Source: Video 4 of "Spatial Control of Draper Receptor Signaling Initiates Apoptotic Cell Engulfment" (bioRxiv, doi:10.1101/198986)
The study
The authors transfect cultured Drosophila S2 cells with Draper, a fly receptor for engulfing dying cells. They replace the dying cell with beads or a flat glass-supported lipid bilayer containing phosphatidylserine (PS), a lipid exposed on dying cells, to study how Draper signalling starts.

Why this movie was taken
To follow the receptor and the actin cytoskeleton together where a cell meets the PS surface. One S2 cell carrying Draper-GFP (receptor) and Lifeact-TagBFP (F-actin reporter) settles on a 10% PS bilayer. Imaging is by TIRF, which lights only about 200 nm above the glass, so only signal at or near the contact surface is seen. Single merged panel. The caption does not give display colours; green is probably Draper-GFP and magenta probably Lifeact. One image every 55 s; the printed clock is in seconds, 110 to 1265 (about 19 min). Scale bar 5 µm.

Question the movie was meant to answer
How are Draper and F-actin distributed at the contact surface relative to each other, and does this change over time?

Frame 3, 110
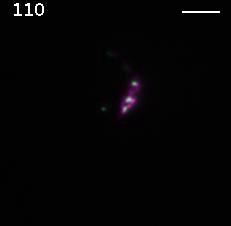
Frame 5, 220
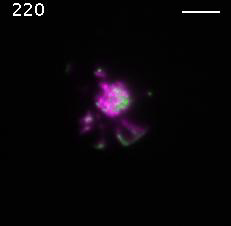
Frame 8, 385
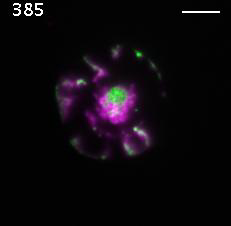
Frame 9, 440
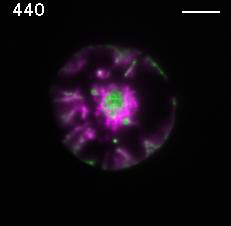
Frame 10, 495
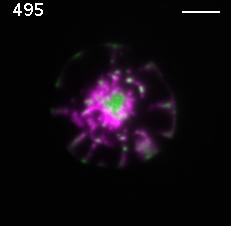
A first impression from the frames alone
Draper and F-actin begin overlapped, then separate into a lasting actin-poor receptor domain. Seen: Draper puncta lie inside an F-actin patch at 110 s. By 275-385 s Draper holds a compact zone with little Lifeact, and by 880 s it forms a smooth disc that stays actin-poor to the end. Bright Draper shows membrane is near the bilayer there, so low Lifeact is probably real actin depletion. Established: T cell synapses also develop a central zone where actin is sparse. Inference: a single engulfment receptor and a lipid ligand may be enough to organise a synapse-like contact, with actin needed for cluster formation but cleared from mature receptor zones.

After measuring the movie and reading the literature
Actin thins beneath clustered Draper receptors
In two filmed fly cells resting on surfaces that mimic a target, an eating receptor and actin first overlap and then actin becomes sparser under the receptor patch than at its rim, which the authors already report in their caption, text and figures.

Stated first: nothing in these movies can test cause. There is no signalling-dead receptor, PS-free bilayer, membrane dye or second actin probe. What can be tested is the pattern, in one cell here and one in Video 6, and the pattern is the authors' own published result.

When the cell first touches the PS bilayer, Draper puncta lie inside a small actin patch (r = 0.83 at 110 s). As a central Draper zone grows, Lifeact inside it falls relative to its edge, from 1.25 at 165 s to 0.99 at 275 s and 0.58 at 385 s, and stays at 0.50-0.79 in 17 of 17 later frames. A blurred simulated disc reads 1.0 without a hole and about 0.63 with a 50% hole. Peripheral Lifeact is flat, so bleaching does not explain the fall.

The claim must be narrow. The disc is poor in actin compared with its own thin rim, not with the rest of the contact: against a band just outside, its core was equal or brighter in 10 of 12 frames from 660 s, and at the end it held more Lifeact than the wider contact (78 against 18). Draper and Lifeact stay positively correlated over the whole cell, and their textures covary in the innermost disc in 15 of 16 frames from 440 s, possibly through compression or bleed-through. From 440 s, 8-36% of shifted masks give an equally low ratio. Separation is clear from 330-385 s, later than the first reader's 275 s, and the rim is often one-sided.

Video 6, with a synthetic receptor and other fluorophores, repeats the sequence: 1.52 at 195 s, 0.79 at 260 s, below 1 in 17 of 18 later frames measured. No other movie is comparable.

I put real relative F-actin reduction at about 82%, and disassembly driven by Draper signalling at about 50%. Inward flow into a ring-bounded centre remains a rival. Fig. 2D opposes it with one plotted cluster that loses Lifeact on its way in. The first reader's wider inference, that one receptor and one lipid suffice and that clustering needs actin, is untested here.

The Video 4 caption describes overlap, segregation and the central actin 'hole'. Figs 2D, S3 and 4D plot it, and the Discussion compares T cell and Fc receptor contacts. Cytotoxic T cells show the same order about 1 min after contact (PMC4448150). Nothing substantial is left as new; a one-frame actin refill at 845 s in Video 6 is a lead only.

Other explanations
1. Sorting by flow: retrograde flow brings Draper to a centre bounded by an actin ring, so no receptor-driven disassembly is needed. For: clusters move inward; Draper sits beside actin at first, 2-3 of 8 sectors. Against: in the one cluster plotted in Fig. 2D, Lifeact falls on the way in; in Video 6 the ratio drops within one 65 s frame at a nearly fixed place. About 30%; not separable here.
2. Membrane lift-off or an organelle. For: late Draper dips at the disc centre (138 against 197 at 880 s) and covaries with Lifeact. Against: the Lifeact fall is present at 385-605 s, when Draper is brightest centrally. About 10% as main cause; a membrane dye is missing.
3. Probe or display: bleaching is opposed by the steady periphery, and colour assignment by Video 6 with other fluorophores. Chroma compression or bleed-through may explain the late shared texture; it cannot be separated in an RGB movie. About 8%.

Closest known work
Nearest: the source preprint 10.1101/198986 (opened), same observation, same movie. Left as new: only a per-frame time course of one cell and its caveats.
PMC4448150 (opened): cytotoxic T cells, actin-rich contact, then central Lifeact loss 52 s after contact on average (15 cells), TCR clustering centrally; differs in receptor, centrosome docking and secretion.
PMC4789268 (opened): Fc-gamma receptor clusters on IgG bilayers move to a central synapse-like zone with Lifeact imaged; passages read do not show this central loss.
PMC13070255 (opened): MERTK in the efferocytic synapse centre, expanding integrin and actin ring; later paper, other receptor.
PMC6425032 (opened): frustrated phagocytosis, actin waves cleared of prominent cortical actin, and membrane lifting near Fc receptor adhesions.
PMC8092387 (opened): review of Draper-family signalling; no such time course in passages read.
Schlam 2015, Yamauchi 2012 and Freeman 2016 are known only as cited in the preprint.

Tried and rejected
Core against outside band: went against the reading in 10 of 12 late frames; the Lifeact peak lies on the disc edge and the band includes dark contact, so I also used interior against edge. Both are reported, because the choice of reference decides whether the disc counts as actin-poor. Bleaching: rejected, periphery steady. Blur: rejected by simulation. Shifted masks: weak for single frames. Late shared texture: cannot be told from compression or bleed-through.

